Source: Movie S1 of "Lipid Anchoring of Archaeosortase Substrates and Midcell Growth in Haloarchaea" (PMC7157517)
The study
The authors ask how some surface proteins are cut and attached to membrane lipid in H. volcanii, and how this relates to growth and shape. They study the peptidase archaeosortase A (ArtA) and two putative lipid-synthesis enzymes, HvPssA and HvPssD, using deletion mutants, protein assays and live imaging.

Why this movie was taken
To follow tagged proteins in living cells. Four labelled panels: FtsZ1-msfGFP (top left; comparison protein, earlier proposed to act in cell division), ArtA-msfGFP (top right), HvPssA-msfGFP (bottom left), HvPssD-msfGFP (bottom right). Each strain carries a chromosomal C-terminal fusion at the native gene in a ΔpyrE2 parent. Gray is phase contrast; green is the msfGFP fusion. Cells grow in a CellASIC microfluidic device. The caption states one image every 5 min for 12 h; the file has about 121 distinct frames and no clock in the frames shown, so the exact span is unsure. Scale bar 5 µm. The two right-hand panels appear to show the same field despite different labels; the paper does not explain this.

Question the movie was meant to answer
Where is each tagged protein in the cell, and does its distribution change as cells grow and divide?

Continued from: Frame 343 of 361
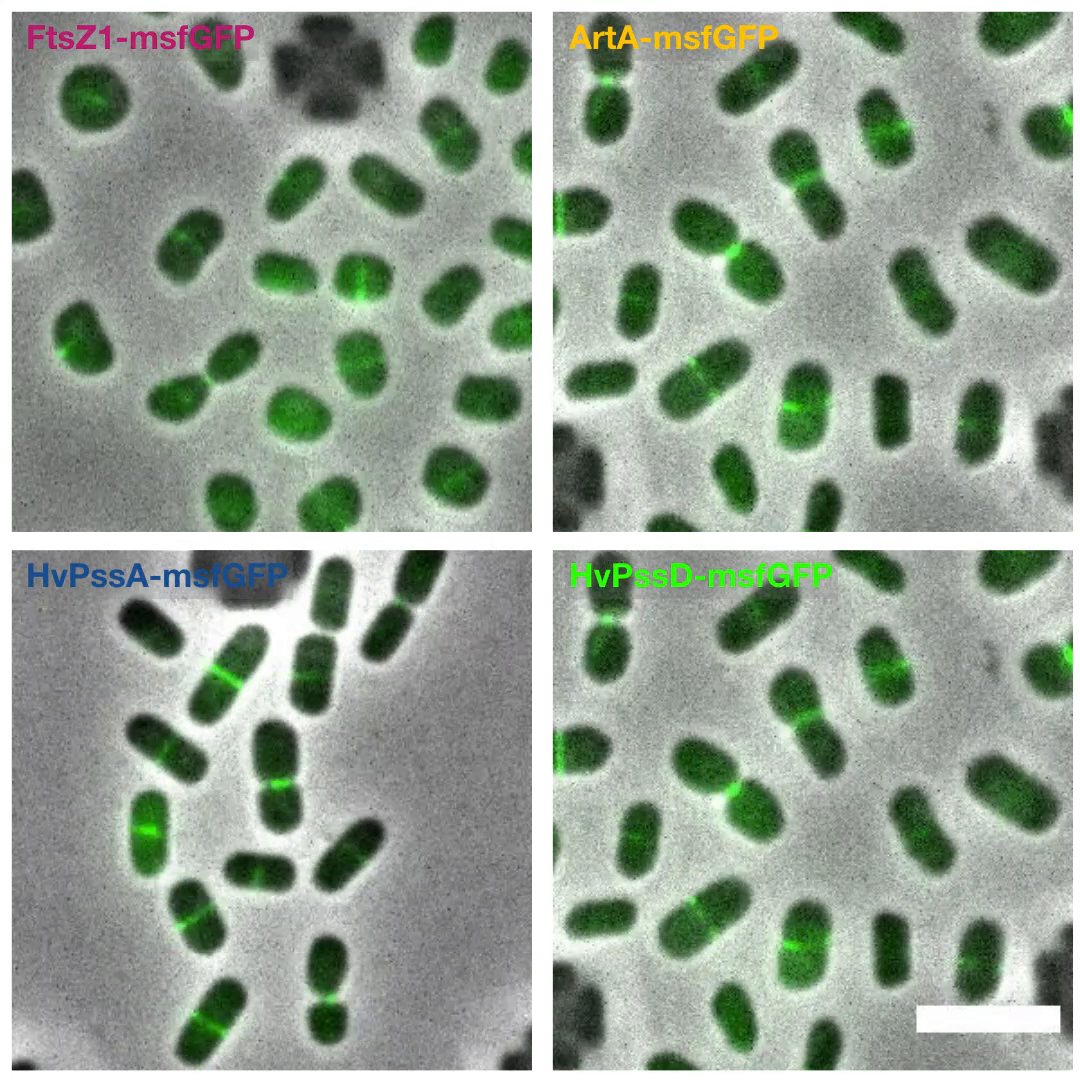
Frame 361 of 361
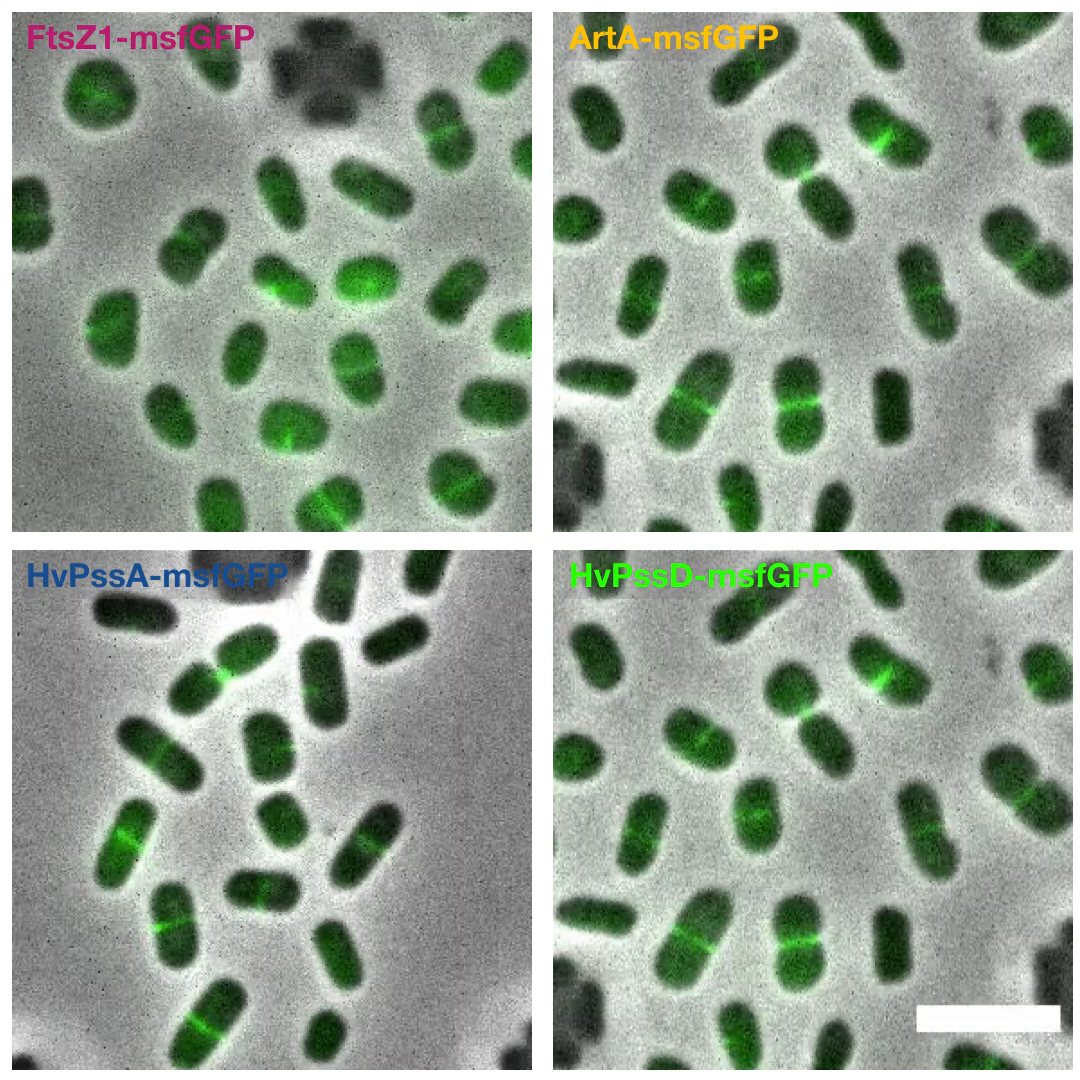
The labelled proteins end as they began, cycling between diffuse signal and midcell assemblies that narrow with the membrane. These last images are again repeats. In the HvPssA strain, a brightly banded rod forms a waist and then a deep neck within about two or three acquisitions, crowding HvPssA there. Another HvPssA pair separates, and its daughters show only faint or passing signal. A newborn gathers HvPssA into a band, then a bright focus that disperses about one acquisition later.

FtsZ1's new band in the bright daughter collapses and spreads without cutting, so that assembly was not yet a working division ring. The stalled FtsZ1 pair has parted, and brief foci or bands in its daughters fade.

In the right-hand strain, both daughters of one division regain crossbands, and a large diffuse cell becomes banded and waisted.

Overall, HvPssA and the right-hand fusion concentrate at division sites, usually before constriction. That fits lipid-anchoring work at midcell, but localisation does not show activity there, and the duplicated field leaves ArtA and HvPssD unresolved.

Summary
Division proteins in H. volcanii cycle between diffuse signal and a midcell band. The band usually forms before pinching, narrows with the neck, then disperses.

The panels replay. FtsZ1 restarts at frame 181, HvPssA at 151 and 301, and both right-hand panels at 211. At three file frames per 5-min image, the unique footage is 60, 50 and 70 images, or about 5, 4 and 6 h, not 12 h. Later passes are not independent evidence.

Bands are present from the start (frame 1). Many cells wait, one HvPssA cell for about 2.5 h with a band, then neck within about 15-30 min. Others are slower: an HvPssA rod takes over 40 min (frames 88-121). The FtsZ1 plate cuts mainly from one side (frames 16-31), and so does an HvPssA rod (frames 67-82). One FtsZ1 pair stalls with a neck near 0.7 µm for about 95 min (frames 94-151), then closes in about 15 min. Daughters re-form bands unequally, and some bands collapse uncut.

Cells also change shape: in the HvPssA and right-hand panels, slim rods give way to shorter, plumper cells. That fits the density-dependent rod-to-disk transition (PMC12240190), but crowding could contribute.

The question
The movie answers this partly. HvPssA-strain signal is weak across cell bodies and concentrates at midcell (frames 1, 112), stays at narrowing necks (frame 130), and mostly leaves after separation, sometimes re-banding in daughters. FtsZ1 behaves similarly. Distribution therefore changes with division, although patches and abandoned bands show that the sequence is not strict. Some of the diffuse signal could be pigment autofluorescence, known in this species (PMC7714787); no untagged cells are shown. The right-hand fusion does the same, but both panels show identical cells throughout, so the movie cannot say whether it is ArtA or HvPssD, nor establish both. A later paper cites work placing ArtA, PssA and PssD with the cytokinetic ring (PMC10869688); that support lies outside these frames. In the paper's companion movie, a tagged S-layer glycoprotein, a protein ArtA processes, also collects at midcell after induction. FtsZ1 and the enzymes are in separate strains, so their order and co-localisation are untested, and localisation does not demonstrate enzyme activity.

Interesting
1. FtsZ1 can reassemble in still-touching daughters, often perpendicular to the old cut but sometimes parallel, then collapse (frames 85-121 and 112-124; parallel case 160-178). Reuse of septal FtsZ1 at the next site is proposed elsewhere (PMC8187382). I am fairly sure of the reversibility and unsure of the reuse. Photoconvertible FtsZ1 would test inheritance; 3D imaging would exclude rolling.

2. Closure can be one-sided, with FtsZ1 or HvPssA ending as a spot in the last bridge (frames 16-31 and 67-82). Division may not need a symmetrically closing ring. The events are clear, but their 3D geometry is not. Super-resolution imaging of FtsZ1 and the S-layer in plates and rods would help.

3. Having a band, starting to constrict and continuing appear separately controlled: bright bands wait, faint ones sometimes constrict, and the FtsZ1 pair stops half-way with FtsZ1 still at its neck, then finishes at normal speed as that signal brightens. Loss of an active constriction component is one explanation. FtsZ2 has been linked to constriction and SepF to anchoring it (PMC8187382). I am sure of this one stall, not of how common it is. Lineage timing with labelled or depleted FtsZ2 and SepF could identify the limiting step.

